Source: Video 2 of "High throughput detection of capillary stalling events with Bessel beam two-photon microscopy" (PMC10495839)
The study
The authors image blood flow through cortical capillaries of living, head-fixed mice through a cranial window. They use a Bessel beam two-photon microscope, which collapses a depth of about 100 µm into each frame, to measure brief interruptions of capillary flow ("stalls") in young and older mice and around a photothrombotic stroke.

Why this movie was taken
It illustrates two-colour imaging, in which blood cells are labelled as well as the vessel. Red is the vessel (a fluorescent dextran in the plasma, probably Texas Red); unlabelled red blood cells exclude the dye and show as dark shadows. Yellow is Rhodamine 6G, which labels leukocytes. The view is a small single panel around a capillary bifurcation. The mouse's genotype, age and stroke status are not stated for this movie. The printed clock runs from 0.00 to 309.85 s, roughly 0.67 s per distinct frame; the scale bar appears to read 20 µm.

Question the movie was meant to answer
How do labelled leukocytes and blood flow behave at this capillary bifurcation over the recording?

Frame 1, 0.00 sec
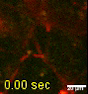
This is a small piece of the cortical capillary bed in a living mouse, where vessels about as wide as a blood cell deliver oxygen to neurons. Dextran-labelled plasma fills the lumen. Red cells exclude the dye and normally squeeze through in single file, so moving blood appears as shifting bright plasma gaps and dark cell shadows. Leukocytes, marked by Rhodamine 6G, are rarer, larger and stiffer. In other work, they can lodge in capillaries and hold up the cells behind them. The recording asks whether labelled leukocytes coincide with interrupted flow at this branch point.

At the start, the capillary arch contains two bright plasma columns, one in the left limb and one at the junction, where an upper branch and a fainter lower-right branch meet. Between the columns lies a dye-poor gap of about 5 µm, probably one or more red cells filling the lumen, and a second gap interrupts the left limb farther down. A Rhodamine 6G-positive spot lies 3-4 µm off the vessel's axis beside the first gap, so it may be a cell against the outside of the wall rather than one blocking the lumen. Another labelled spot below the arch has no visible vessel around it, so its identity is uncertain. One frame cannot show whether the blood is moving; columns and gaps that stay put would indicate a stall.

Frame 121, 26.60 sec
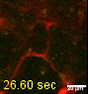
The arch capillary is stalled as the recording opens, then flows for only about ten seconds. From 0 to 7.09 s both dye-poor gaps hold their places to within about 1 µm in every frame, as trapped red cells would, while the upper loop's left limb and the lower-right branch keep brightening and dimming with passing blood. By 7.98 s the left limb of the arch has refilled and the gaps begin to shift. Twice a gap appears to climb that limb toward the junction, at about 9.8-11.1 s and 15.1-16.4 s, at roughly 5-7 µm/s. That suggests blood running up the limb into the junction, although sampling every 0.4-0.9 s could mislead on direction.

The last clear gap passes at about 17.3 s, and plasma then runs unbroken and nearly unchanging along the arch. Fast flow could blur the cell shadows, but a lumen emptied of red cells and slowing down would look the same. Just before this, at about 15.1 s, a Rhodamine 6G-positive patch appears far along the lower-right branch and moves about 6 µm closer to the junction by 21 s. It is probably a leukocyte lodging there, and its arrival nearly coincides with the loss of visible red-cell traffic in the arch.

The other labelled spot stays beside the arch while plasma fills the lumen next to it, so it lies at or outside the wall.

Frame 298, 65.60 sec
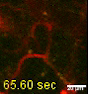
Blood around this junction comes almost to a standstill while a leukocyte sits in the lower-right branch. Until about 26 s the upper loop's left limb and the lower-right branch flickered with passing plasma and red cells. From 27 s to 65.60 s the dye in the arch, both limbs of the loop and the lower-right branch varies no more than the surrounding tissue does. The unbroken plasma in the arch is therefore more likely a standing column than brisk flow. The loop's left limb supports this, because dye fills its upper part and ends at a sharp edge that barely shifts, probably against trapped red cells.

The Rhodamine 6G-positive patch on the lower-right branch persists and resolves into two lobes. Its leading end creeps about 3 µm toward the junction in 39 s, close to 5 µm/min. A mobile, stretched leukocyte fits better than a fixed wall cell. It probably obstructs this branch and holds up the connected vessels, though a block outside the field could have stopped the flow as well.

The labelled spot beside the arch keeps its place just outside the dye-filled lumen and does not obstruct it.

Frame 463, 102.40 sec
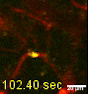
The leukocyte from the lower-right branch breaks loose, catches at the junction and is then driven into the arch. At 70.92 s it has stretched thinly along the branch, and by 71.81 s an intensely Rhodamine 6G-positive cell fills the junction while the branch holds no label. It has covered about 20 µm within 0.9 s, far too fast for crawling, so a pressure difference probably pushed it. It stays at the junction for about 12 s with one end in the right limb of the loop. It withdraws that end by about 82.5 s and slides about 10 µm into the arch, mostly between 83.78 and 85.11 s, lengthening from about 5 to 8 µm. It then nearly stops, gaining only about 1 µm by 102.40 s, so it probably fits the lumen tightly or grips its wall.

The dye on both sides of the cell stays unchanged, so the arch is probably stalled. The right limb of the loop darkens beginning near the junction, is dark almost throughout by about 95 s and then stops changing, which fits red cells packed behind the leukocyte. The left limb fills with plasma from 86.4 to 97.5 s and begins flickering again at 98.4 s together with the lower-right branch, so blood probably moves again along that route while the arch remains closed.

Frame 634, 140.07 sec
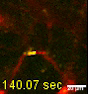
The leukocyte remains wedged in the arch capillary, moving by a surge and a slow catch-up. Its front advances about 3 µm between 108 and 112 s, stretching the cell to about 10 µm, and then almost stops. Its rear follows more gradually and the cell shortens again, so the net gain is about 3 µm in 38 s, or 5 µm/min. Front extension followed by rear retraction would fit active crawling, but a deformable cell pushed past a tight spot could do the same. A small labelled spot ahead of the rod, clearest from about 128 s, may be a leading protrusion, or a separate platelet or cell fragment.

The plasma ahead of the cell and behind it stays unbroken and changes no more than the surrounding tissue. No red-cell gap enters, so the arch is probably stalled and filled with standing plasma. The right limb of the loop stays dark and unchanging too.

The loop's left limb and the lower-right branch behave differently. Both flicker strongly, often together, apart from a pause from about 110 to 115.5 s when plasma stands in the lower half of the left limb. Blood therefore seems to pass between these two branches through the junction, bypassing the blocked arch.

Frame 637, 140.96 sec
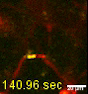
The leukocyte stays lodged in the arch capillary, with no resolvable progress in this 0.9 s. The whole tissue shifts by about 3-4 µm: the arch, the perivascular spot, the isolated spot below and the upper vessel all move the same way, so this is brain or animal movement rather than cell migration. Relative to the perivascular spot, the rod-shaped leukocyte and the small labelled spot ahead of it hold their places. At the creep rate estimated earlier, the cell would advance less than 0.1 µm in this time, too little to see, so this interval cannot separate crawling from passive wedging.

Plasma still fills the lumen on both sides. The stretch just behind the leukocyte looks slightly dimmer, with brighter plasma nearer the junction. A red cell could be pressed against its rear, but a single-frame difference this small could be noise or a slight change in focus with the movement. No change in flow can be established here.

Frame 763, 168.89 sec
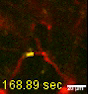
The leukocyte keeps creeping through the arch capillary without releasing. Measured against the surrounding tissue, it gains about 2 µm in 28 s, or 4-5 µm/min, close to the earlier pace. Its rear advances slightly more than its front, so the rod shortens by up to 1 µm. Rear retraction would fit crawling, but a soft cell pushed from behind could shorten too. The small labelled spot ahead moves on with it, so a leading protrusion or a fragment pushed in front both remain possible.

Blood meanwhile keeps passing the blocked arch. The loop's left limb and the lower-right branch flicker throughout, and the brightening of both at 168.89 s is one such passing plasma stretch. A faint labelled body shows the route directly: it lies near the top of the left limb at 160.02 s, label streaks from the junction into the lower-right branch at 160.91 s, and it is farther along that branch at 161.35 s. If this is one cell or platelet, it travelled about 50 µm in 1.3 s, or roughly 40 µm/s, while the lodged leukocyte hardly moved. The right limb of the loop and the plasma on either side of the leukocyte remain unchanged, so the stall is confined to the arch and that limb.

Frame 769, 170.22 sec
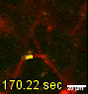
The leukocyte stays lodged in the arch capillary, with no resolvable advance in 1.3 s. The tissue slides back by about 2-3 µm, carrying the cell, the perivascular spot and the isolated spot below with it, so this is brain or animal movement. At its earlier creep rate the cell would gain only about 0.1 µm.

The loop's left limb and the lower-right branch dim from their peak at 168.89 s, but the left limb remains brighter than its usual level. A stretch of plasma has therefore probably moved on and been followed by red cells, as expected if blood is still flowing along this route. It need not mean that the bypass has closed.

The short plasma column behind the leukocyte changes by only about a tenth, little more than the surrounding tissue varies, so no refilling or leak past the cell is established. The dark edge at its rear has a counterpart below the cell outside the lumen, so it may be an imaging effect rather than a trapped red cell.

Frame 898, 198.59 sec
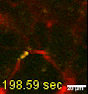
The leukocyte is rounding the shoulder of the arch and entering the left limb, bending as it goes. Against the surrounding tissue it gains about 3 µm up to 194.60 s, or 7-8 µm/min, then jumps ahead. It covers another 2-3 µm by 198.59 s, most of it between 194.6 and 196.8 s, about five times its previous pace. The whole rod moves, front and rear together, so it has probably slipped past a tight or sticky point rather than merely extended. The rod also resolves into two lobes from about 180 s, the trailing one brighter. The cell may be pinched or folded as it takes the bend, but two closely joined cells cannot be excluded.

The small labelled spot ahead moves down the limb with it, so it is not fixed debris; a leading protrusion or a fragment pushed in front both fit.

Plasma fills the lumen vacated behind the cell. The right limb of the loop remains dark and unchanging, so it still seems stalled behind the leukocyte. The left limb and the lower-right branch keep flickering and brighten together at 189.28 s, while the column behind the leukocyte hardly alters. This fits blood continuing along the bypass without disturbing the blocked arch.

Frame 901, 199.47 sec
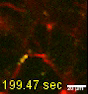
The leukocyte is still lodged at the shoulder of the arch capillary, with no clear advance in 0.9 s. It drops about 3-4 µm together with the perivascular spot, the isolated spot below and the arch itself, so the brain or animal moved. Relative to the perivascular spot, the cell changes position by only about 0.5 µm, within measurement error. The ground gained in the recent jump has not been lost, so the cell did not simply recoil.

Both lobes and the small spot ahead keep their order and spacing. The lobes now look more equal in brightness, but one frame cannot show whether the cell's contents shifted.

Plasma remains on both sides, dim just behind the cell and brighter toward the junction. A capillary at the upper left shows continuous dye in this frame. It has lit up briefly several times before, so this is probably another passing stretch of plasma there rather than a lasting refilling, and the tissue shift may also bring more of it into view.

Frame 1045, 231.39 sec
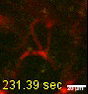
The leukocyte breaks free, but normal flow does not return to the arch for long. Up to 220.75 s it creeps down the left limb, its rear gaining about 5 µm in 21 s, roughly 15 µm/min. It also stretches into a tadpole about 15 µm long, with a rounded rear and a thin labelled strand reaching the small spot ahead. That continuity favours one deformed cell with a leading extension. It then accelerates, its rear moving almost 4 µm by 223.85 s, and by 224.74 s it has left the visible limb. Clearing the remaining 20 µm or so within 0.9 s fits loss of wall grip or friction followed by transport in the blood.

The right limb of the loop, dark for over two minutes, refills with plasma between 224.74 and 225.18 s. Such close timing indicates that it had been stalled behind the leukocyte. The left limb flickers as it did before, which supports its role as part of the bypass.

Plasma also refills the arch, but from about 226.5 s a dye-poor gap stands beside the perivascular spot, with plasma columns on either side and a dim left limb. Through 231.39 s this pattern only drifts about 2-3 µm down the limb. Red cells are therefore probably held in a nearly stopped column.

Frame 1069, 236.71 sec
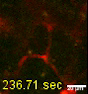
With the leukocyte gone, the arch capillary is open to plasma but its blood is nearly stopped. The same dye-poor gap and plasma columns persist through all the frames of these 5 s, shifting back and forth by about 3 µm relative to the tissue and ending within about 2 µm of where they began. Freely flowing red cells would change the pattern from frame to frame, and a fixed narrowing would not move together with the edge of the neighbouring column. Trapped red cells, nudged by small pressure changes, fit best. No labelled cell is visible in the arch, so the leukocyte itself is no longer the visible block, and the obstruction may lie farther along.

The left limb of the upper loop still carries changing plasma and red cells: it fades by 233.16 s, returns at 234.05 s, dims within half a second and is almost lost at 236.71 s. The right limb stays evenly filled, so its dye cannot show whether it is moving. The lower-right branch also shows dye farther along by 236.71 s, though its outer part is dimmer than while the leukocyte was lodged.

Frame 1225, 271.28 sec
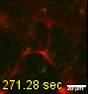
The arch capillary remains nearly stalled for these 35 s. Its dye-poor gap, flanked by the same two plasma columns, is present throughout, so the red cells making it are probably trapped rather than new arrivals. No labelled leukocyte re-enters the arch in this interval.

The trapped column slowly reverses. Until about 250 s it wavers over 2-3 µm, and from then to 271.28 s it creeps some 3-5 µm back toward the junction, opposite to the direction in which the leukocyte left. The gap and the far edge of the left-hand plasma column shift together relative to the tissue. A moving column of blood explains this, whereas a local narrowing or a wall cell would stay in place. Such slow reversal suggests that the pressures at the two ends of the arch are nearly equal, although this movie does not measure pressure.

Flow elsewhere continues. The loop's left limb refills by 242.47 s, dims at 247.79 s and goes on flickering, as does the lower-right branch near the junction, so blood still passes these branches. At 260.64 s a faint labelled body appears at the lower end of the left limb for one frame, probably a passing cell or platelet. The stall therefore seems confined to the arch, and perhaps to the loop's unchanging right limb.

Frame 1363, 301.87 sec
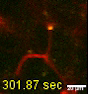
Flow returns to the arch capillary after more than a minute of near-stall. The trapped column keeps creeping toward the junction until about 295 s, carrying its dye-poor gap out of the arch and leaving a dim stretch at the shoulder. It then edges back and, from 299.65 s, rearranges within single frames. Plasma spreads from the arch down the left limb, its edge advancing roughly 9 µm between 299.65 and 300.98 s, so blood is now moving away from the junction at about 7 µm/s or more. A faint labelled body crosses the junction at 300.54-300.98 s, and plasma refills the lower-right branch. Pressure between the branches has probably shifted, but this movie cannot show what released the column.

Leukocytes also pass nearby. A strongly Rhodamine 6G-positive cell shows at the top of the loop's right limb at 292.56 s in one frame only, so it passed quickly. Another, about 5 µm wide, appears at the same place at 301.87 s and was absent at 300.98 s. It arrived after the arch had reopened and so cannot have caused the arch to fill. One frame cannot show whether it is passing or lodging.

The loop's left limb fades and returns repeatedly and is faint at 301.87 s, in keeping with changing plasma and red cells, while the right limb stays evenly filled.

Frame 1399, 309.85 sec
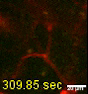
The labelled leukocyte passes on without lodging here. By 302.31 s the Rhodamine 6G-positive cell has left the top of the loop's right limb and no visible branch contains it, so it stayed for less than about 1.4 s, whereas the earlier cell took over two minutes to clear the arch. Dye-filled plasma remains where it sat; its exit route was not captured.

The arch now carries moving blood again. Its bright, even plasma column lasts to 302.31 s, dims by 303.20 s and then changes from frame to frame, most clearly in the left limb, which is broken into bands at 307.19 s. During the preceding near-stall the pattern only crept, so these changes fit red cells following the plasma through the reopened arch. The reopening came before this leukocyte appeared, so its departure need not explain their return.

The loop's left limb keeps flickering, clearest at 305.86 and 308.52 s, while the right limb's steady dye does not reveal whether it flows. The recording ends with all branches perfused with plasma, red-cell traffic visible in the arch, and no leukocyte lodged in view.

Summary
Blood at this capillary junction stops and starts, and a labelled leukocyte accounts for much of the longest interruption. The arch was stalled from 0 to 7.09 s, then carried moving red-cell gaps until about 17.3 s. A Rhodamine 6G-positive cell appeared in the lower-right branch at about 15 s and crept toward the junction, and from 27 s dye in all connected branches stood almost still. At about 71 s the cell jumped to the junction, lodged for about 12 s, and entered the arch at 83.78-85.11 s. It crept through at about 5 µm/min, with brief surges, later reaching 15 µm/min, and vanished between 223.85 and 224.74 s. While it was lodged, the loop's right limb also stood still, but from 98 s blood kept passing between the left limb and the lower-right branch. After release, the right limb refilled at once, yet red cells in the arch stayed nearly trapped from about 226.5 to 299 s, drifting back and forth. Flow returned at 299.65 s. Another leukocyte, seen at 301.87 s, passed within 1.4 s.

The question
The movie largely answers this. One leukocyte travelled from the lower-right branch through the junction and arch, being in view for about 209 s and inside the arch for about 140 s. It was probably the plug for the arch and the loop's right limb, because both were unchanging while it sat there and the right limb refilled within about a second of its release. Blood bypassed it through the left limb and lower-right branch; a faint labelled body took this route in about 1.3 s at 160-161 s. The arch nevertheless stalled twice with no labelled cell in it, so leukocyte plugging is not the only cause. Dye shows motion only when its pattern changes, so a uniform plasma column cannot prove either flow or stasis, and absolute flow was not measured.

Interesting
1. The leukocyte alternated slow creep with jumps of 10-20 µm in about a second. It may be held by adhesion and driven by pressure when its grip fails, or be squeezed passively until friction drops. The sequence is well supported; the mechanism is uncertain. Blocking integrins such as LFA-1 or Mac-1 while tracking cells and red-cell velocity would help separate these.

2. The arch stalled before and after the leukocyte, and its blood appeared to move in both directions: apparently toward the junction at 8-17 s, slowly back and forth at 226-299 s, and away from the junction at 300 s. It may bridge points of nearly equal pressure, which would make it easy to stop. Confidence is moderate for reversal and low for the cause. Line scans in all branches would test it. Even stalls of a few seconds lower oxygen inside capillaries in other work (PMC12340613), so an oxygen probe would show what these cost the tissue.

3. A Rhodamine 6G-positive spot persisted beside the arch from 0 to 309.85 s. It could be a pericyte, perivascular macrophage, adherent leukocyte or autofluorescent material. Its persistence is clear, its identity is not. Cell-type reporters and imaging before dye injection would distinguish these.

